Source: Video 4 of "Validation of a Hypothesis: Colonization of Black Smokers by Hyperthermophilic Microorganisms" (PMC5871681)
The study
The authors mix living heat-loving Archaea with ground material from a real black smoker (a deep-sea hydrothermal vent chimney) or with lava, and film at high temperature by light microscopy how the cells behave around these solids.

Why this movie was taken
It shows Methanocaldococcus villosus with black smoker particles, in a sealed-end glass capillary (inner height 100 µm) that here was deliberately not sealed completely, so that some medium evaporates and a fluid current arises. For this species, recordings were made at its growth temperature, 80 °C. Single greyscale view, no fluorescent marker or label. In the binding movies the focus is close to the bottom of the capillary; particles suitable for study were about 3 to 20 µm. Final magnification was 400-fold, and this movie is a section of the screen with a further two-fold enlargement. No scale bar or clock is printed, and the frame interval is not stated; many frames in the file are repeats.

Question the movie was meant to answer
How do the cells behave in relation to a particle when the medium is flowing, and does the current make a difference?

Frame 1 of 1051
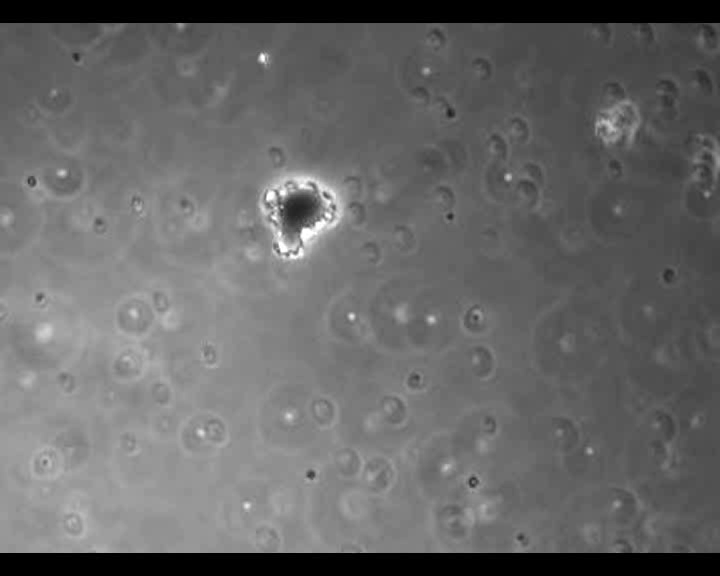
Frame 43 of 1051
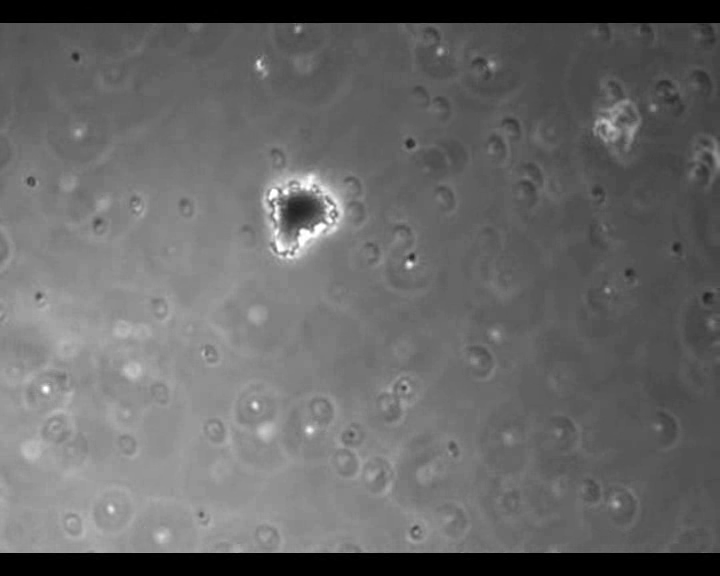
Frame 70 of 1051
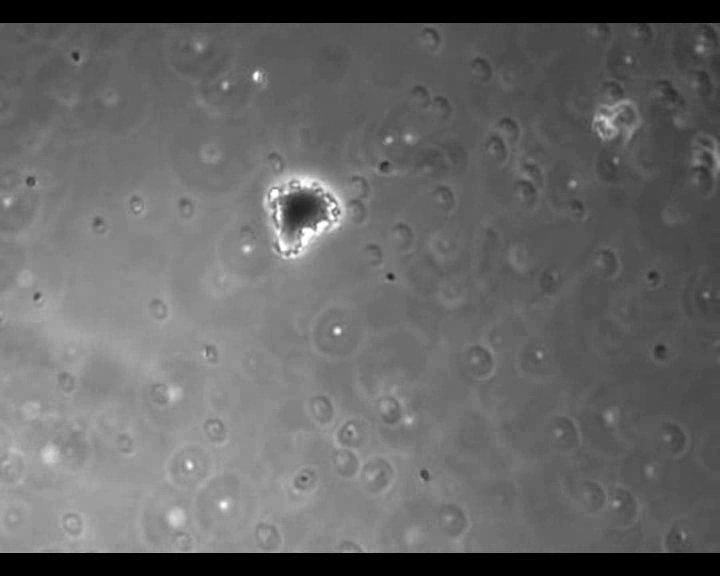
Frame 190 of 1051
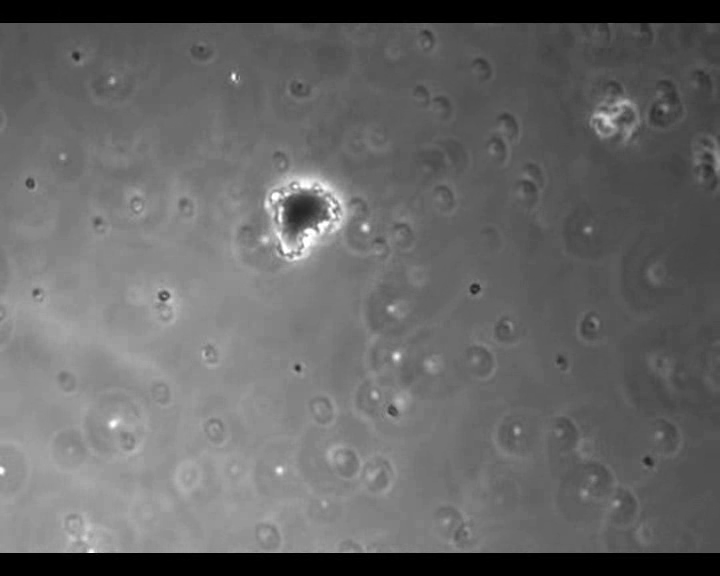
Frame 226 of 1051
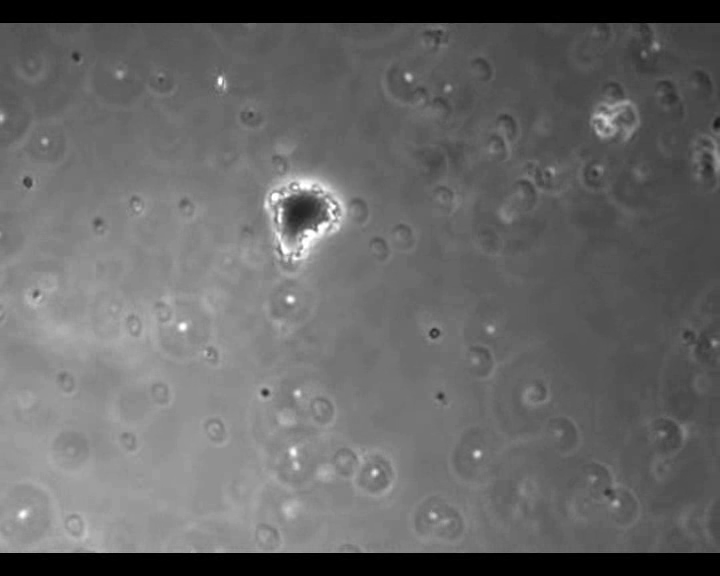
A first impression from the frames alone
A bright body creeps off the line of the current, then stays fixed for the rest of the movie. Seen: the notes do not mention this body. It moves first mainly toward the level of the particle (about frames 1-70), then mainly sideways (about 70-271), with at least one small step back. After about 271 it stays put to the end. From the sheets its pace is roughly a quarter of that of a dark cell drifting near the glass. Neither leg follows the diagonal stream, although the net shift is roughly downstream. At frame 61 it looks double. Inference: it could be a mineral grain or cell clump that attached cells haul and then anchor, a grain swinging on a tether until it comes to rest, or a grain sliding unevenly on the glass. Its brightness and permanence fit a grain better than a free cell. The background includes no cell-moved grain in this movie, but the notes say another movie of the study is captioned as showing this species moving a small particle.

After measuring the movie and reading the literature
Tiny bright speck creeps downstream, then locks
One bright speck about the size of a cell creeps downstream at about a tenth of the speed of drifting cells, wandering sideways about as much as they do, and then locks abruptly in place, as a small body loosely held near the glass would; why it creeps and sticks was not tested.

What cannot be settled comes first. There is no cell-free grain, stain, scale or clock, so whether the speck is a grain or a cell, and why it moved and stopped, is untested. Everything below concerns one speck and one stop.

Seen: the speck is a single real object. It moves from near (263,58) toward the level of the chimney particle, then mostly sideways, and locks at (212,76) at about frame 257 until the end. Its doubling at frame 61 is a passing cell, and the field does not drift comparably. Its downstream pace is about 0.4 px per step, against 4-5 for 406 drifter tracks: a tenth or less, not a quarter. At the stop, step size falls about fourfold and the image steadies, though compression may contribute to the steadier brightness.

Must something steer it off the stream? Its cross-stream spread over 64 steps is 10 px, against 11 for bright and 9 for dark drifters, so no steering is required. But evidence also points the other way. At 32 steps its spread exceeds both classes, its cross-stream path is more persistent than a memoryless walk (P about 0.01, or 0.04 allowing short-range memory), and its second leg drifts 34 px across the stream. A body held near glass should also wander less than free cells. Along the stream its excursions are tighter than a random walk over the full path, but not clearly in any part of it.

Does the current push it? Its net motion is downstream, and it made no net progress along the stream in the one lull that occurred while it moved (1 of 4). Yet that stall is within ordinary variation (17th percentile), and the correlation with flow is weak (r = 0.22).

Inferred: a small body near or loosely bound to the glass is dragged, jiggles, and sticks (about 0.6). Hauling or anchoring by cells (0.15) is not excluded: no attached cell was resolved, but one could be hidden. The single comparison grain, in Video 6, moved far faster, straighter and against the drift.

Repeats: 0 of 5 movies. I withdraw the earlier statement that Videos 2 and 3 contain slow creepers: those bodies are not slow for their movies.

The paper does not mention the speck; Figure 1 was viewed, while Figures 2-3 were read by caption only. The nearest opened work, PMC5491521, describes bacterial 'mobile adhesion' before immobilisation. What is left is one more instance in a new setting, with its mechanism untested.

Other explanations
(a) Hauled or anchored by attached cells: about 0.15. For: paper reports the behaviour; persistent cross-stream motion and off-stream second leg. Against: no attached cell is resolved in the frames enlarged, but a cell-sized body could hide one, so this is not proof of absence. The one comparison grain (Video 6, n = 1) runs nearly straight about 165 px at about 8 px per kept step of 3 frames against the local drift, against 0.2 px/frame downstream here; one grain does not define all cell hauling. (b) Slow scanning cell or cell pair that adheres: about 0.12. Size fits; against, it stays bright at rest where in-focus cells are dark. Not excluded. (c) One fixed tether: under 0.05; circle rms 4.8 against 5.2 px for a line. A moving anchor is not excluded. (d) Drift, repeated frames or tracker swap: under 0.02; all 526 kept frames differ and free cells still jitter in the lull (SD 1.24 px). Remainder: undetermined.

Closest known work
Nearest, opened: PMC5491521, which describes 'mobile adhesion' (citing Boks et al. 2009, not opened): bacteria displaced over micrometres on a surface before immobilising at a fixed site; the authors speculate that binding tethers increase in number. Same: creep, then lock. Differs: bacteria, not an unidentified bright speck among archaea at 80 °C in a current. Left as new: one instance in this setting, mechanism untested. PMC5871681 (opened): cells move small solids; the Video 6 grain is much faster and straighter. PMC3709152 (opened): M. villosus is 1-2 µm and adheres to abiotic surfaces by flagella. PMC12198726 (search result only): simulated particle near a wall in shear.

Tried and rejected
Arc for a fixed tether (no real gain over a line). Frozen or repeated frames as the cause of the lull (cells still jitter). Videos 2 and 3 bodies as repeats: rejected, they are not slow relative to their own movies. Other slow tracks in this movie: some at 1.0-1.5 px/step mostly along the stream (e.g. 329-395, 835-1051); two at 0.31 (473-597) and 0.36 px/step (951-1037) were not checked by eye and may be tracker jumps to fixed marks, so I do not claim the speck is the only or slowest creeper. Chimney particle shift up to about 9 px and flake shift 2-5 px belong to other objects; the particle's shift is partly cross-stream or upstream and shows that bodies here can move without following the flow. No absolute speed or diffusion coefficient is claimed.

